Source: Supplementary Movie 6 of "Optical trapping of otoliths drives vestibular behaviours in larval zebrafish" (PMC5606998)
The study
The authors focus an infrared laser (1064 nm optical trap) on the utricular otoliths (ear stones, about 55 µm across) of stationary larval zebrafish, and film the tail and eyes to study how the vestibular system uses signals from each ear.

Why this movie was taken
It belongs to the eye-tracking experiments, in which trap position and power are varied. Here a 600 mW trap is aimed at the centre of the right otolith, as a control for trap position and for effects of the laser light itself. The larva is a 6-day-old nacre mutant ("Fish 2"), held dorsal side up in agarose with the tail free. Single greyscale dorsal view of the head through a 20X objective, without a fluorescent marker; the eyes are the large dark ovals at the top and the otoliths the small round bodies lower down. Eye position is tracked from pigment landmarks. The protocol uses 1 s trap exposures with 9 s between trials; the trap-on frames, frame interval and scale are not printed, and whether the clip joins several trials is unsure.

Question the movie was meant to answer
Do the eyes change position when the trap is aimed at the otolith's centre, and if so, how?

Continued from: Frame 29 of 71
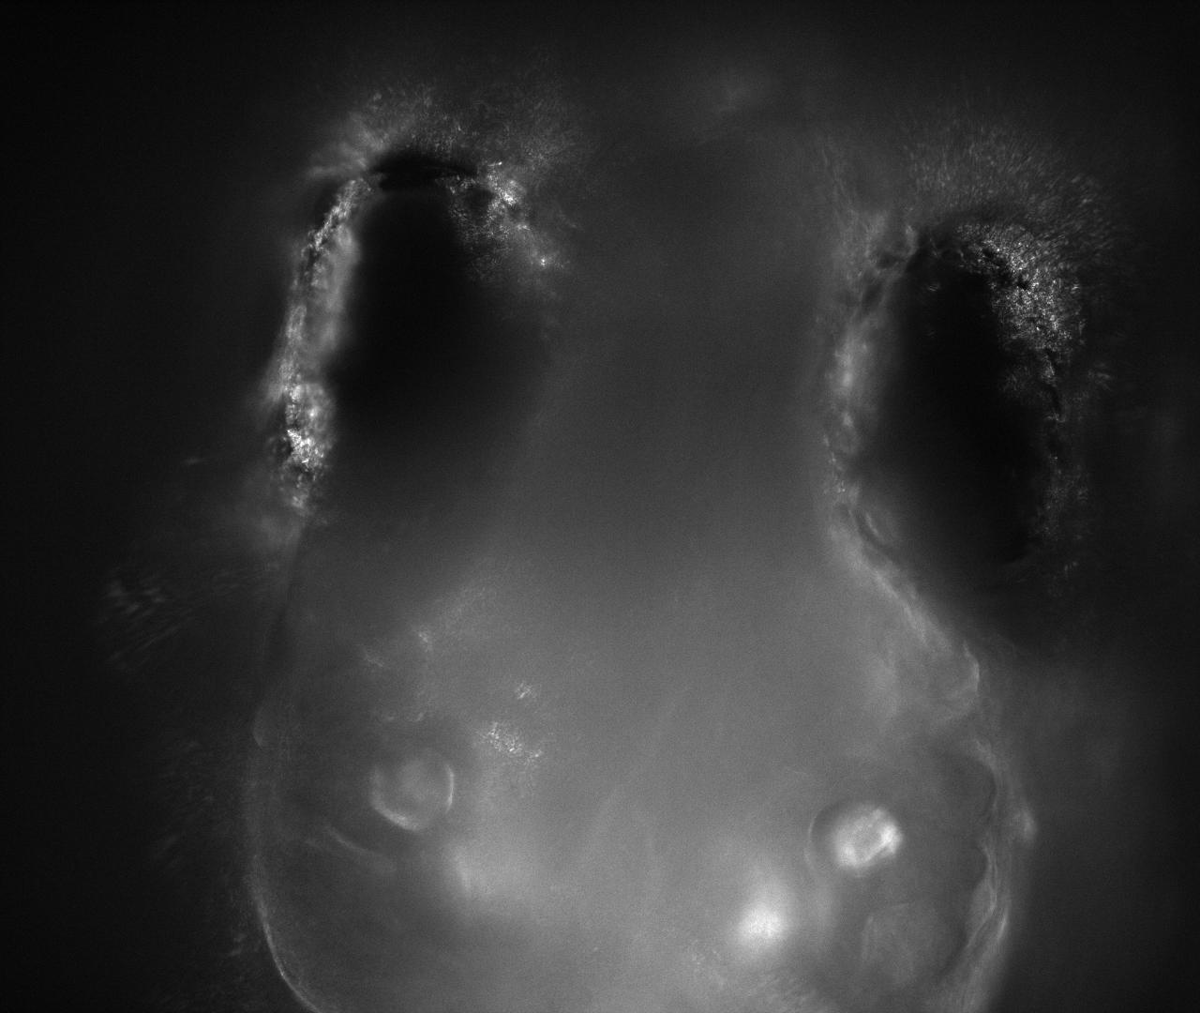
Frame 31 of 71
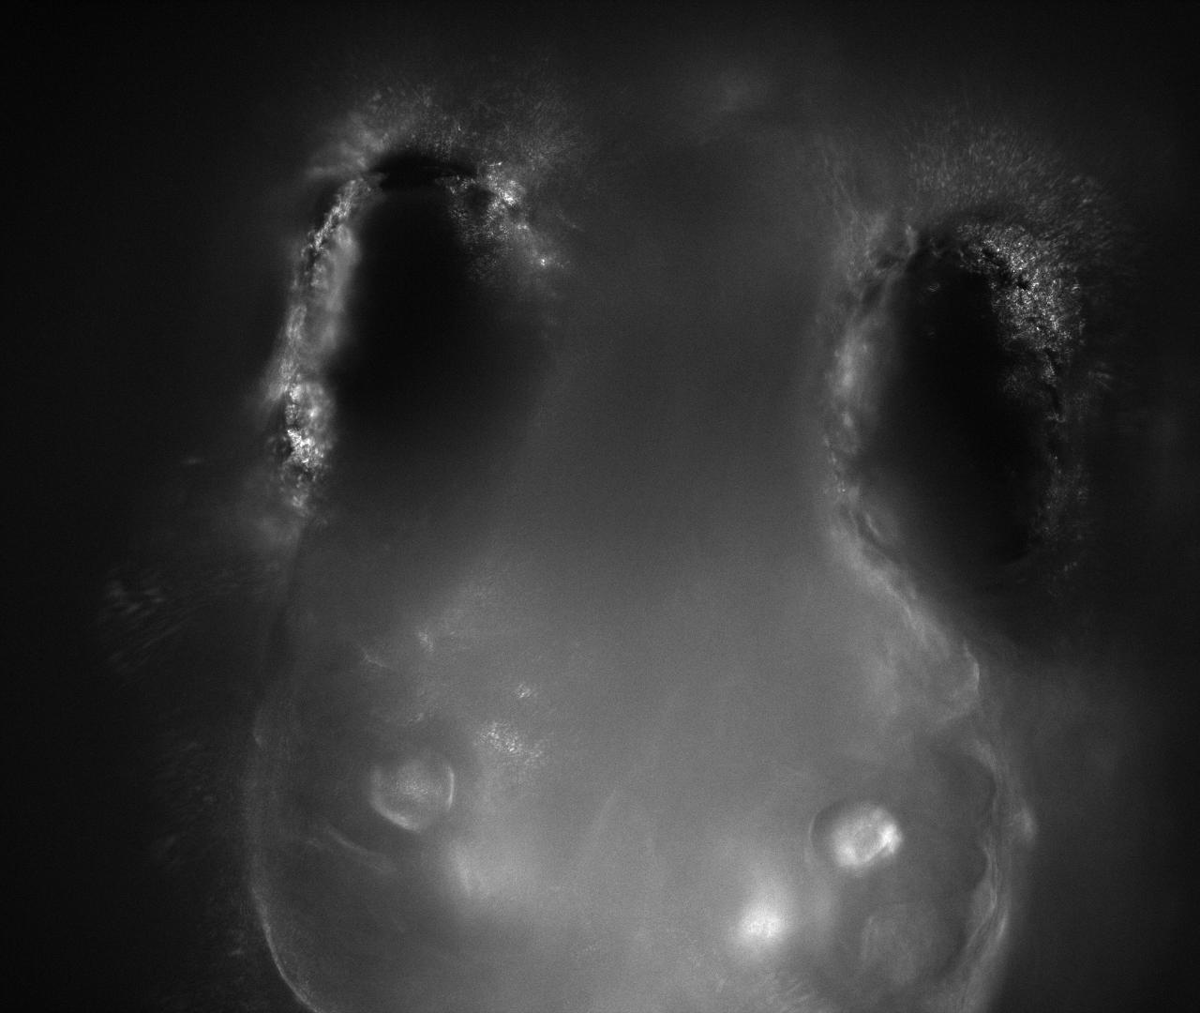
The dimmer of the two otoliths changes at the end of this interval: its interior becomes slightly brighter and more grainy, while its outline stays in place and the other stone shows no comparable change. This is possibly infrared light scattered inside the crystalline stone, which would make it the first hint that the trap is on. A small change in focus or axial position could also do it, and one frame cannot show whether it lasts. In an unmirrored dorsal view this would be the larva's left ear, not the right one named for the experiment, so which ear is targeted needs care.

Neither eye makes an abrupt movement. The eye on the far side has drifted about 0.3° nasalward since the first frame, a trend that long precedes this change and so cannot be caused by it. If the trap has just come on, hair-cell signals may have had too little time to turn the eyes, so the next frames matter more than the earlier ones. The hindbrain still pulses without an accompanying eye movement.

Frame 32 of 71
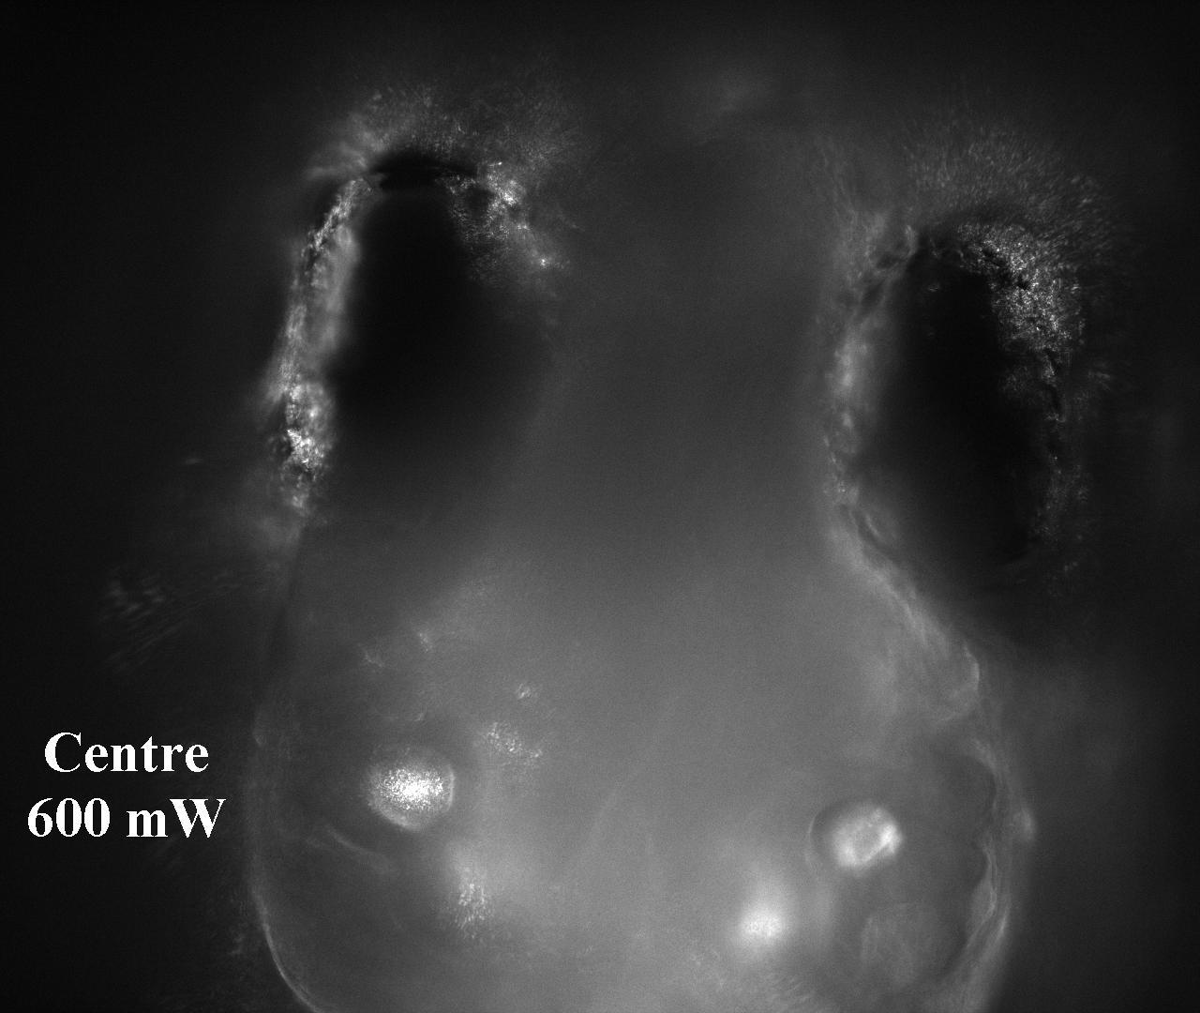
The trap is now on and its light reaches the targeted stone: the otolith that looked faintly grainy one frame earlier is filled with bright speckle, most intense at its middle, as the label "Centre 600 mW" appears. Crystalline calcium carbonate probably scatters the infrared beam, so this is a sign of illumination, not of otolith motion. The rim stays in place, as expected if sideways forces nearly cancel, although axial push or a submicrometre bundle deflection would be invisible here.

A smaller speckled patch appears over the bright body just behind and medial to it, possibly the deeper saccular otolith scattering stray light. The opposite utricular otolith is unchanged. The dark interiors of both eyes brighten very slightly too, so some trap light probably spreads through the head or the optics.

Neither eye makes a large movement, but one frame may be too early. The frame 31 graininess was probably the onset of this exposure, which makes the preceding frames most likely a pre-stimulus baseline. The lit stone is probably the left one: the companion movie of the same fish, in the same view, labels it LO, although the legend of this clip says right.

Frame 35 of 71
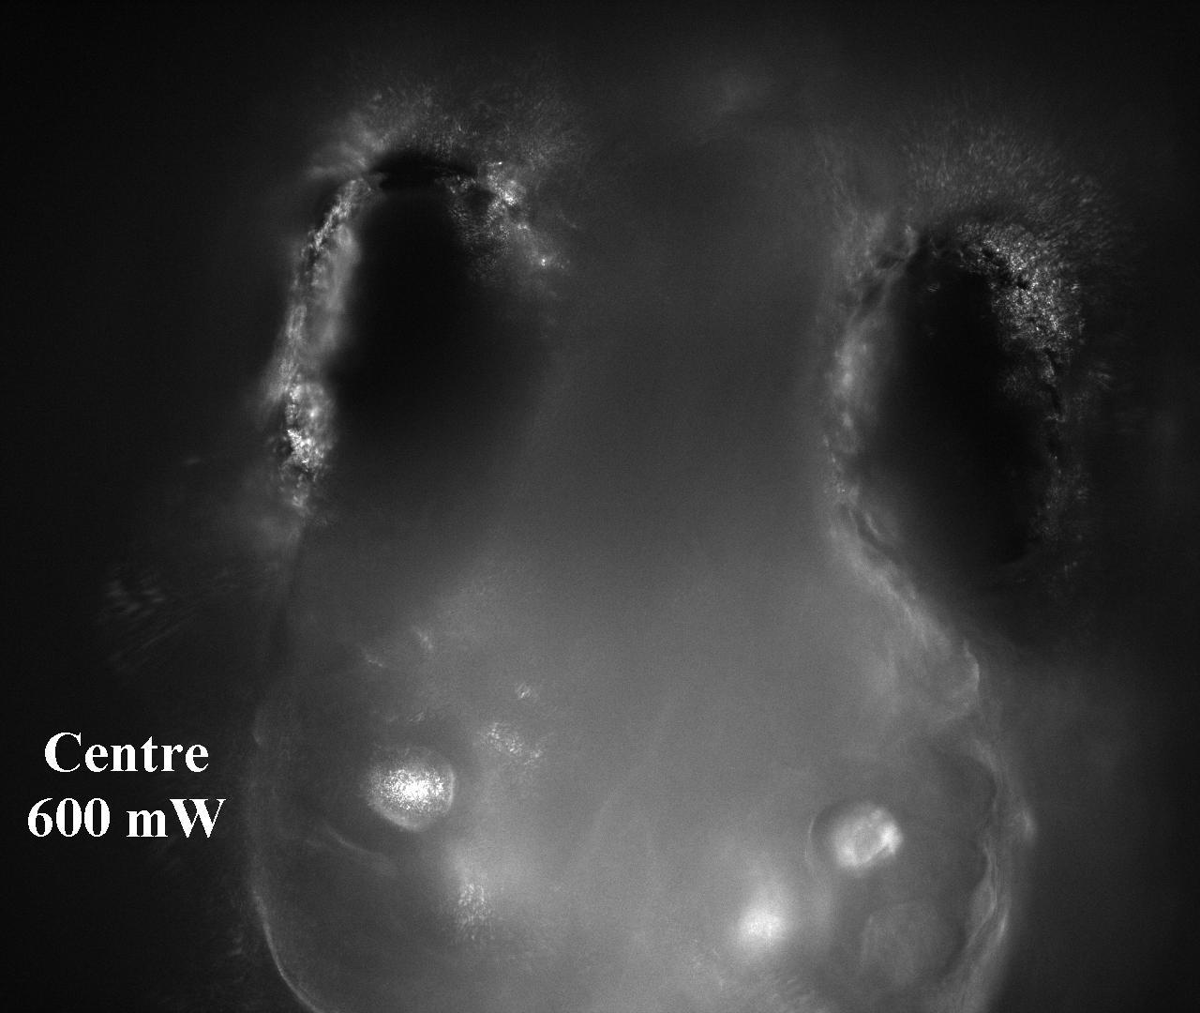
The larva gives no clear reflex while the trap stays on: the targeted stone keeps scattering bright speckle, yet neither eye rolls. The far-side eye shifts toward the midline by roughly a tenth of a micrometre, which stray trap light could mimic, and it keeps turning nasalward at the rate it had before the beam came on.

This is the first informative test of the stimulus, because the exposure is already long enough for a reflex. In the companion trial on the same fish, a trap on the lateral edge of the same stone moved both eyes toward the opposite side within one or two frames, with most of the shift reached within about five. Here the centred beam has not unbalanced the utricular drive in that way, probably because its sideways forces on the stone nearly cancel; both otoliths keep their outlines in place. It also begins to argue against axial push, warming or light detection as a strong trigger of eye movement, although a delayed or slow rotation remains possible.

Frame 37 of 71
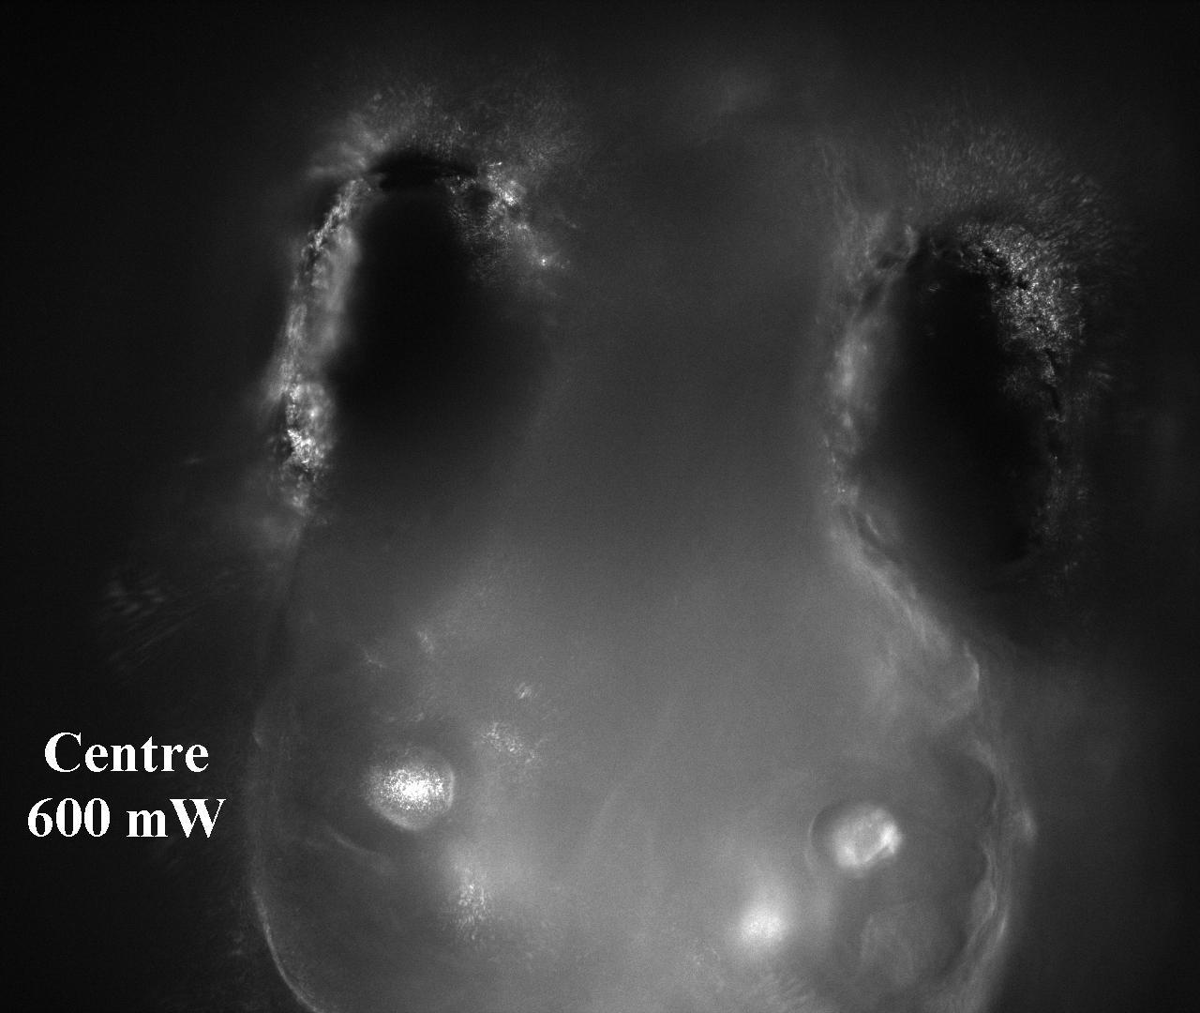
The larva still shows no roll of either eye as the centred trap stays on. The targeted stone scatters bright speckle and both otoliths stay seated, while the far-side eye continues its earlier slow nasalward drift without a change of pace.

Eyes that do not respond need not mean silent hair cells. In the zebrafish utricle, hair bundles point in different directions across the macula, with opposed groups on either side of a line of polarity reversal (PMC9772181). A push along the beam could therefore disturb bundles slightly yet leave little net directional signal for the hindbrain to pass to the eye muscles. The movie cannot separate such balanced stimulation from no stimulation.

The absence of a response with the trap lit further weakens heating or light detection as a strong, fast trigger of eye movement. A slow response, or one after the light goes off, is still possible.

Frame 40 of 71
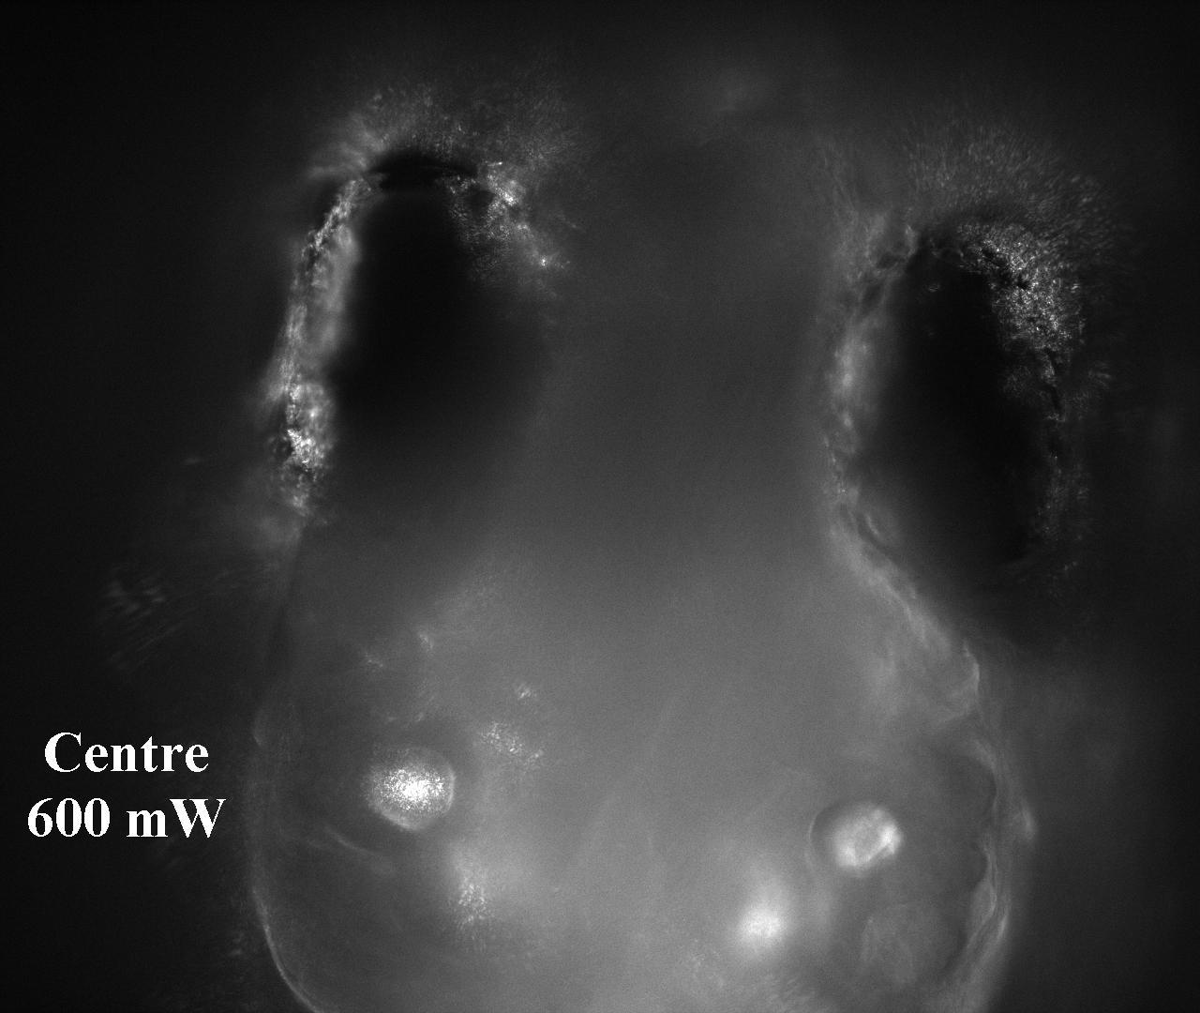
The larva gives no reflex-like eye roll after about eight frames of continuous trap exposure. The targeted otolith keeps scattering bright speckle and stays seated. The far-side eye has now turned about 0.4° nasalward since the first frame, at nearly the rate it had before the beam, so this drift does not report the trap.

The duration now matters, because warming should build up while the beam stays on. Something does build up: both ears and their stones have crept backward together by roughly a quarter of a micrometre since onset, and the eye beside the lit ear has shifted toward the midline by about as little. Warmed tissue expanding, or a faint body effort, could do this; neither is seen directly. It weakens heat as a cause of a visible eye reflex, but not heat as such.

The opposite, unlit utricle probably continues its resting input to the hindbrain. If the lit ear's output had shifted strongly, the resulting left–right imbalance should have rolled both eyes, so the two ears' signals probably remain close to balanced.

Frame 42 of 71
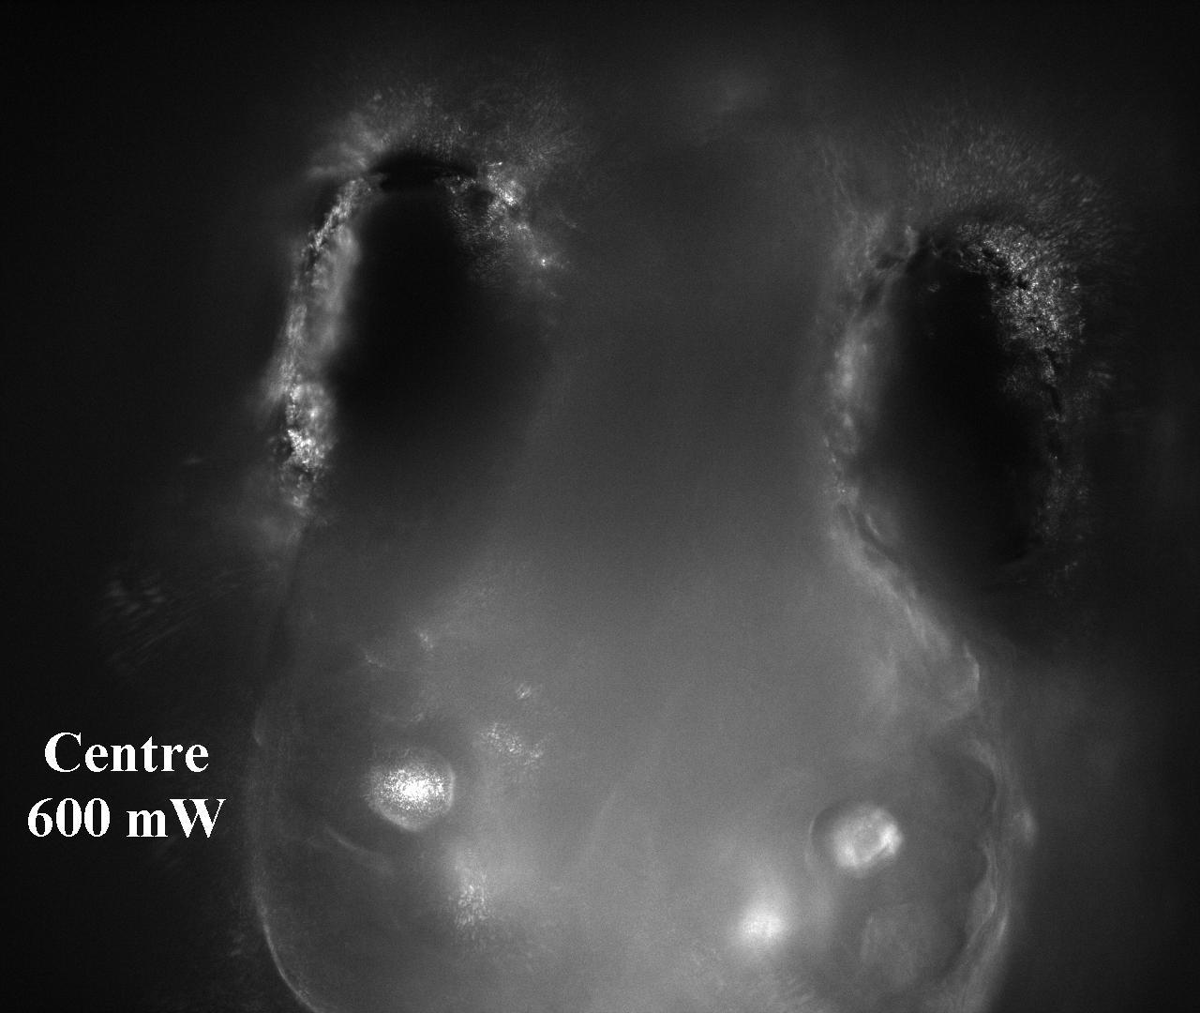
The larva's eyes still do not roll while the centred trap stays on. The targeted otolith scatters bright speckle and remains seated, the opposite utricular stone holds its place in its capsule, and the slow nasalward drift of the far-side eye goes on as before the exposure. The head's tiny backward creep continues, carrying stones and capsules together, so it is not otolith motion.

The heart, however, seems to have quickened. The hindbrain pulses that came every six frames or so before the trap now come slightly faster, with the latest two about five and a half frames apart. If these are heartbeats, the larva's body may be reacting to the beam even though its eyes are not.

The exposure has now lasted about ten frames without a roll, so the vestibular drive to the eye muscles probably remains close to balanced. These frames still cannot separate unstimulated hair cells from stimulation that cancels across the macula.

